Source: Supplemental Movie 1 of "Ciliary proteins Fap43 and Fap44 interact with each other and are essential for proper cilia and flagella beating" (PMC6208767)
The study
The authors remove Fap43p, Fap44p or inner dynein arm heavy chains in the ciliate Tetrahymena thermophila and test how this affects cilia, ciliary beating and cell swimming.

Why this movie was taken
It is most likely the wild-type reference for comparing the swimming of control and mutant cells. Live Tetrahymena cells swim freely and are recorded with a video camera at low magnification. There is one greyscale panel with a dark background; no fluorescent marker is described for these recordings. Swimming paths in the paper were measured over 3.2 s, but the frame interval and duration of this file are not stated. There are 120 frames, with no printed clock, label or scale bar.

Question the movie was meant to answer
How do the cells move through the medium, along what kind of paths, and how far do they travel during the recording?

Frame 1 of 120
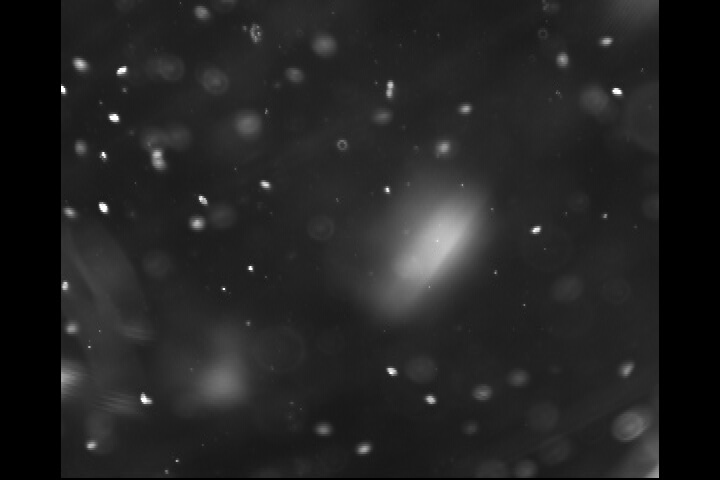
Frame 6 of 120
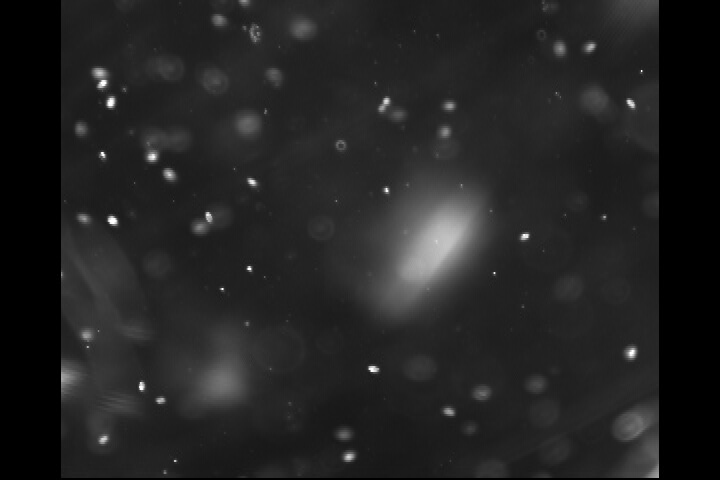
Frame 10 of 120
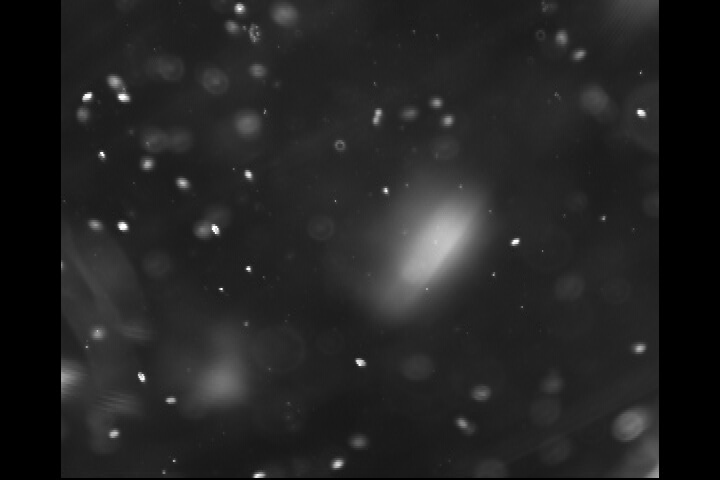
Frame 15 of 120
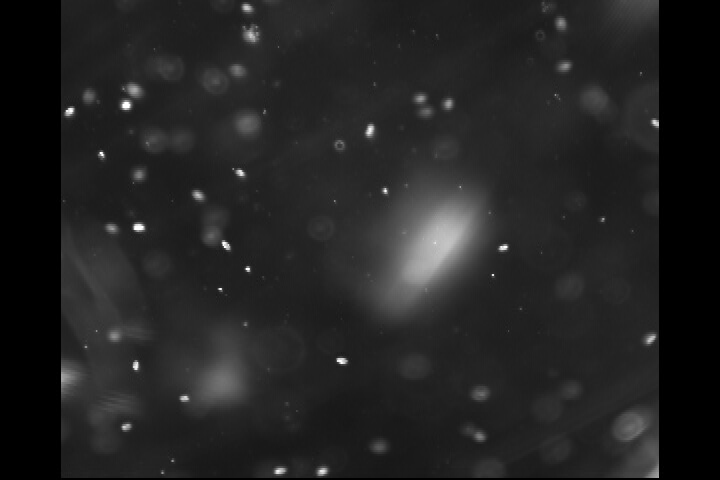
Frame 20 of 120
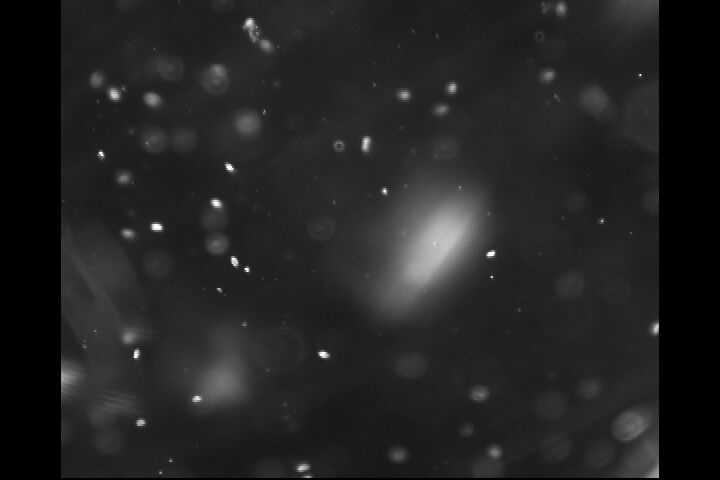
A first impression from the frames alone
One cell follows a regular staircase path with a period of about 33 frames, far longer than the body rocking of its neighbours. The cell alternates between level rightward runs (roughly frames 11-24, 44-58, 79-89, 109-120) and down-right descents (roughly 28-41, 61-75, 92-104), with its long axis broadly following. The level runs are spaced about 33 frames apart, or roughly nine to eleven body lengths. Earlier notes read single steps as a chance parallel run or an unbalanced stroke, and the summary gave a weave of two to four body lengths with an 8-15 frame rhythm. Over the whole movie this looks like a stable second rhythm. Known: ciliates swim on helices whose pitch depends on the balance of thrust, spin and lateral turning. Inference: the cell may have an unusually long helical pitch (slow spin relative to thrust), or a slow superhelix riding on the usual short one. Either would show that ciliary coordination has a slow mode that net displacement does not capture.

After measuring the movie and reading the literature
One fast Tetrahymena follows a threefold longer corkscrew
One of 30 tracked Tetrahymena cells in what is probably the wild-type movie swims at normal speed along a regular corkscrew-like path with a period near 32 frames and a pitch of about nine body lengths, roughly three times that of its neighbours, most simply because it rolls more slowly, although the roll itself cannot be seen.

Tetrahymena rolls about its long axis while turning slightly to one side, which bends its path into a helix. In this probable wild-type movie, cells with a clear rhythm usually wobble every 9-14 frames, over at most 3.5 body lengths. One cell of 30 tracked does not. Followed through all 120 frames as a single object, it weaves with a period of 32 frames, holding 0.88-0.92 of heading variance, with turns 30-35 frames apart. Its pitch is 9.2 body lengths. The first reader's observation is right. None of 167 tracks in four other swimming movies matched it, though the two with normal speed were crowded and incompletely tracked.

Two readings were offered: slow spin, or a slow superhelix riding on a short helix. The decisive test, seeing the body roll, cannot be run: there is no landmark. The indirect test favours slow spin but does not settle it. In the 8-15 frame band the target's wobble is 1.6 degrees, the lowest of 30 tracks, yet two nearly straight cells have 1.7 and 2.0 degrees, so a hidden short helix remains possible. Brightness also has a 10.8-frame peak, which could be a third harmonic.

A flat weave is less likely. Projected speed varies once per cycle near quadrature to heading, as a tilted helix would; five of six neighbours show the same at their own periods. The twice-per-cycle signal matches prediction over the whole track (3.9 against 4.0%), but varies between halves and was clear in only one of six neighbours, so I give it little weight. Planar simulations at constant speed show neither; varying thrust was not simulated.

The cell's speed is normal and its turning rate ordinary (4.8 degrees per frame against a median of 5.4). Slowing roll 2.7-fold would then explain both the long pitch and wide swing. That step is inference. In MOESM19, probably FAP43-KO, periods are also long, but speed falls and median pitch stays near 36 px; this cell keeps full speed.

The source paper plots distance swum and shows paths, but reports no pitch or roll in anything I read. The nearest study gives 129 +/- 29 um in 60 cells, with roll and thrust tightly coupled. What is left as new is one outlier.

Limits: one cell, 3.7 cycles, waves of unequal height, chosen after the fact among 197 tracks when random turning gives such a peak in up to 0.2% of single tracks. Cause is untested, and genotype is inferred. This is not evidence of a general slow ciliary mode.

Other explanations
Superhelix, or slow steering by a cell whose short helix is too thin to see: about 25%. For: tracks 0 and 16 show such thin-helix cells exist (1.7-2.0 deg); the target's flux peaks at 10.8 frames. Against: 10.8 is one third of 32.4, and no short wobble or rocking is detected. The speed test does not separate this rival from the favoured one.
Chance run of turns: about 7%. Single-track rate up to 0.2%, but post hoc among 197 tracks; the null also ignores the speed phases.
Planar weave near glass: about 5%. For: Tetrahymena swims straight or randomly after hitting glass and planar circles occur in MOESM19. Against: speed modulation. A planar weave whose thrust itself varies with the weave was not simulated, and a surface that merely slows roll is not excluded.
Two cells joined, flow, repeated frames: under 2%.
Mutant-like cell or mislabelled movie: genotype is inferred, not printed. In MOESM19 (slow, likely FAP43-KO) periods are long (median 26 frames), but speed falls too and median pitch is 36 px, unlike the target.

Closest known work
Nearest, PMC8531007 (opened): 3D tracking of T. thermophila; right-handed helices in 60 of 60 cells, pitch 129 +/- 29 um and robust to forward speed, forward and revolving velocities tightly coupled. Same: helical swimming with roll. New here: one cell at normal speed whose pitch is about three times its neighbours'. If the movie's median pitch (33.6 px) equals 129 um, it is about 390 um, roughly 9 SD out (inference; no scale bar in the movie, and individual values in that paper's Supplementary Fig. 2 were not seen).
PMC4541324 (opened): Paramecium, sinusoidal, circling and meandering paths; different genus, no long-pitch outlier in the passages read.
PMC8187229 (opened): simulations; pitch is speed over circling frequency, and circling and spinning frequencies may differ; no real cell reported.
PMC6284593, PMC8622496, PMC3794946: search abstracts only.

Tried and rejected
The first linker swapped cells at crossings; replaced by a stricter linker and a single-cell follower. The lateral-residual spectrum crashed and was replaced by the short-band test with injection. That test first covered 15 chosen neighbours and left out the straightest; extended to all 29, it weakened the case against a superhelix. At the wrong period (32.2 frames), 14 long control tracks show once-per-cycle speed terms up to 17.8%, large only in slow, turning or irregular tracks (5, 11, 12, 18); the rest are 2% or less. Brightness is an unreliable roll marker in neighbours. Body-versus-heading phase in neighbours scattered in sign; nothing drawn from it. Other automatic hits over 8 body lengths (main 14; MOESM25 27, 32; MOESM26 9; MOESM19 14, 17) were near-straight, slow, turning or weakly periodic, with two or so cycles (24 of 63 hits plotted, MOESM19 ones judged from numbers only). Handedness cannot be told from one view.

